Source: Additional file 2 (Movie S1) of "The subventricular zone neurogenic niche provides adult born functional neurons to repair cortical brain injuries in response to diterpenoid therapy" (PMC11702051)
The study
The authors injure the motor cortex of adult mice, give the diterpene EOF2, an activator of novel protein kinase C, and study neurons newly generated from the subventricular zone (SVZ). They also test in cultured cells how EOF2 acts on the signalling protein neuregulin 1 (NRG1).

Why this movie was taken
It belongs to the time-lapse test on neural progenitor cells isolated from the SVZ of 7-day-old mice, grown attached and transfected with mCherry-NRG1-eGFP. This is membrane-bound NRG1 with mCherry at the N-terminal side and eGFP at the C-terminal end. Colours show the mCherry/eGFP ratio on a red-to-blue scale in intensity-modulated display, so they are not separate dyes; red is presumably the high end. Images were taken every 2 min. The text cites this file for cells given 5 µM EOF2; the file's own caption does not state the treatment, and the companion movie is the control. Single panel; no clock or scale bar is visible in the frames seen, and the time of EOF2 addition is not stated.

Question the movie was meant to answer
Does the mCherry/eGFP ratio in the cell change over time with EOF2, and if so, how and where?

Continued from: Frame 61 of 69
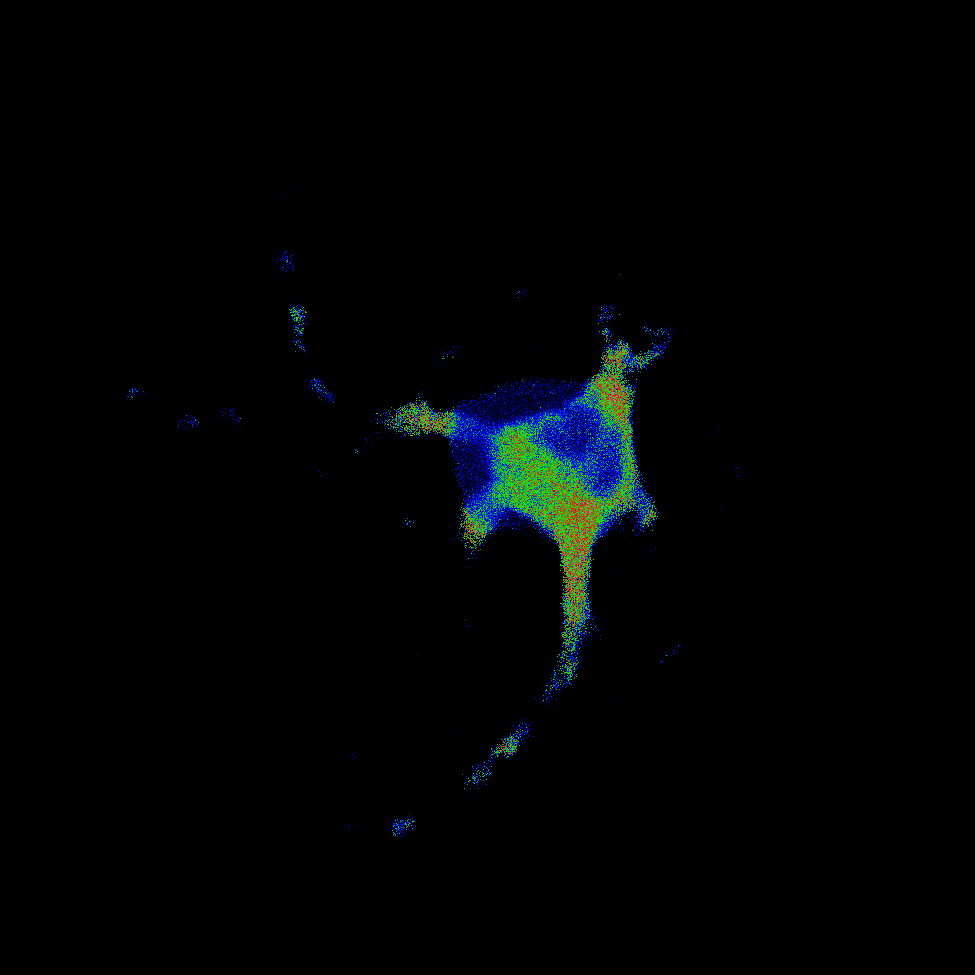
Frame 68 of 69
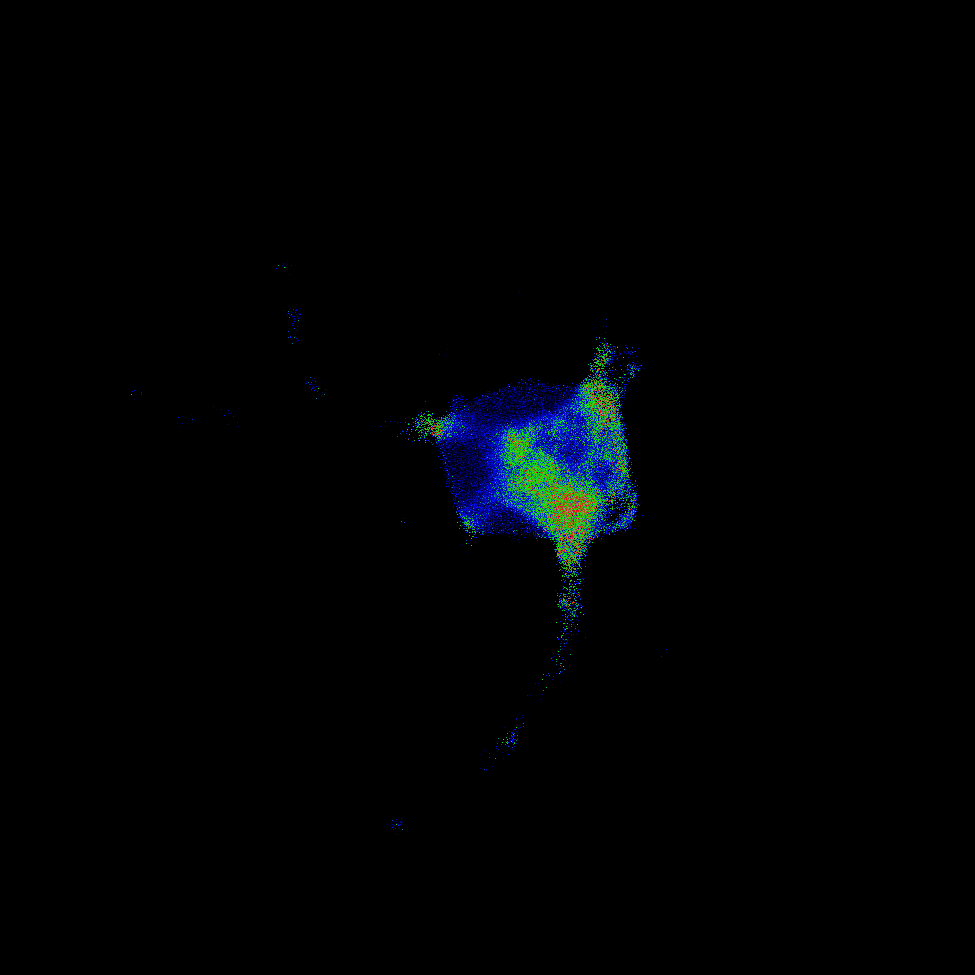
The progenitor shows no clear lasting loss of mCherry relative to eGFP in its processes: the ratio eases at once, is lowest about 6 minutes into this interval, then climbs over the next 6 until the somatic band and the short process beside the lobe exceed their starting level and the long process nearly regains its own. The steep fall in the final 2 minutes, to 134 minutes, resembles the earlier reversible dips. The distal processes nearly vanish while low-ratio cytoplasm stays visible along the soma's edge, so focus is again the likelier cause.

The cell margin does remodel. The knob at the end of the opposite flank curls toward the soma until its rim almost encloses a signal-poor gap, probably a folding ruffle or protrusion. The side branch at the flank's top shortens and bends into a small loop beside it. Both changes are present at the high-ratio moment, so focus alone does not explain them. In other cells, the PKC activator PMA induces ruffling, and NRG1 shedding is preferential in ruffling protrusions (PMC4929465), so these folds are where local cleavage would be plausible; here the knob itself reads high at the well-focused moment.

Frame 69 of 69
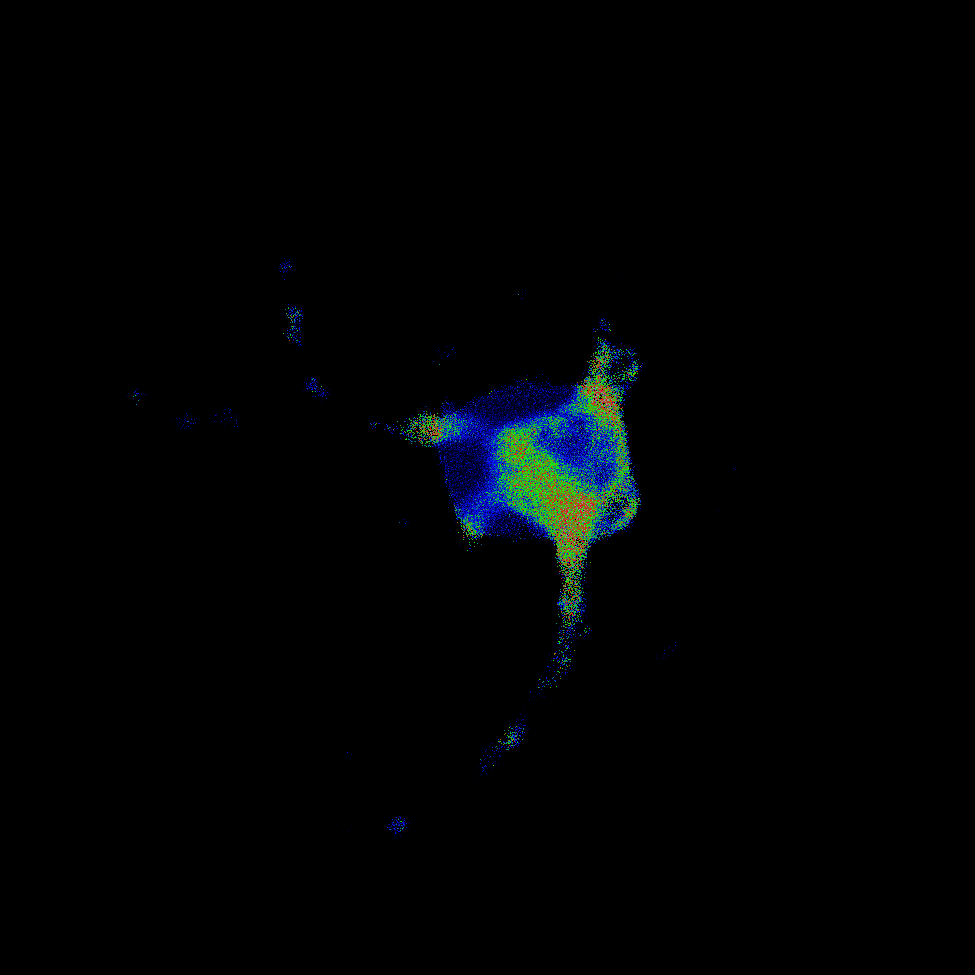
The progenitor recovers part of its mCherry/eGFP ratio within 2 minutes. The somatic band, the long process, the short processes and the opposite flank all rise together, and distal stretches reappear in place, but the long process reaches only about 60% of its displayed level 4 minutes earlier. Replacing shed ectodomain everywhere that fast is implausible, so refocusing is again the likelier cause of the rise. The incomplete return, at the last frame, cannot be told from incomplete refocusing.

The curled knob now shows a nearly closed, clearer rim around its signal-poor gap, and the side branch at the flank's top also bends around a gap. These are probably folding ruffles or looped protrusions; vacuoles are possible, and refocusing may simply make the rims clearer.

At 136 minutes the cell ends with its probable precursor pool largely intact and its main processes in place. Outside the dips, the somatic band has drifted down by about 8% on the displayed scale over the whole recording, a small change that slow shedding or unequal bleaching of the two tags could produce. Without the time of EOF2 addition, this one cell cannot settle whether the drug promotes cleavage.

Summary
The SVZ progenitor makes NRG1 as a membrane precursor with mCherry on the signalling side and eGFP on the cytosolic tail. In HEK293T cells, EOF2 progressively lowered this mCherry/eGFP ratio, as expected if the ectodomain is shed (PMC7176668). From 0 to 136 minutes, this cell instead kept a high-ratio band from the soma into the long process and a second high area along the opposite flank, probably pools of uncut precursor. The ratio in the processes dipped more than ten times, for example near 56, 62, 68, 76, 80, 106, 118 and 126 minutes, sometimes involving the soma, and usually recovered within 2 minutes. Soma and arbor changed together, so focus changes are likelier than shedding and replacement. A last dip at 134 minutes had only partly reversed by 136. Meanwhile the cell's edge remodelled: a low-ratio veil widened between two short processes, the rounded lobe flattened, and from about 116 minutes a forked tip gathered into a knob and then curled.

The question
The ratio changes over time, but mostly as brief, reversible dips. Comparing well-focused moments, the processes were highest in the first 40 minutes, about a quarter lower in the long process from about 44 to 92 minutes, and nearly as high again at 108–120 minutes, so that loss was not lasting. The somatic band drifted down by about 8% on the displayed scale. The companion control appears to show the same cell, rotated; which recording came first is not stated. It has similar abrupt dips, so these do not require EOF2, but its somatic band drifts upward instead. Display ranges may differ and control processes are often clipped at the top, so this contrast is suggestive only. The movie answers partly: a slow, small loss in the soma is possible, but whether EOF2 causes it is not shown. Faintness and low ratio fall on one display scale and cannot be separated here. Separate channels, focus control and the addition time are needed.

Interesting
First, the cell keeps a stable ratio map, high in the somatic band and low between it and the opposite flank. The low area keeps its place in this movie and the control, so it is probably over the nucleus. The high band could reflect precursor in secretory compartments or eGFP quenched by acid, as proposed for a similar probe (PMC4929465). Organelle markers, pH neutralisation and an uncleavable NRG1 would test it.

Second, NRG1-bearing margins form rims around signal-poor gaps. A faint loop lies beside the flank's top from the first frames, so loops there are not only late; the knob's rim forms after 120 minutes. Folded ruffles are my moderate-confidence guess. In HEK293T cells given the PKC activator PMA, shedding was preferential in ruffling protrusions (PMC4929465). Membrane dye, fluid-phase dextran and z-stacks would separate ruffles from vacuoles.

Third, the low-ratio veil between two short processes grows from almost nothing at the start, most clearly after 90 minutes, while the rounded lobe loses about a third of its area. The cell is probably spreading between its processes and flattening. Confidence is moderate, since the change persists across well-focused moments. The veil's low ratio could mean cleaved tails or only weak signal; membrane-labelled z-stacks with and without EOF2 would test it.

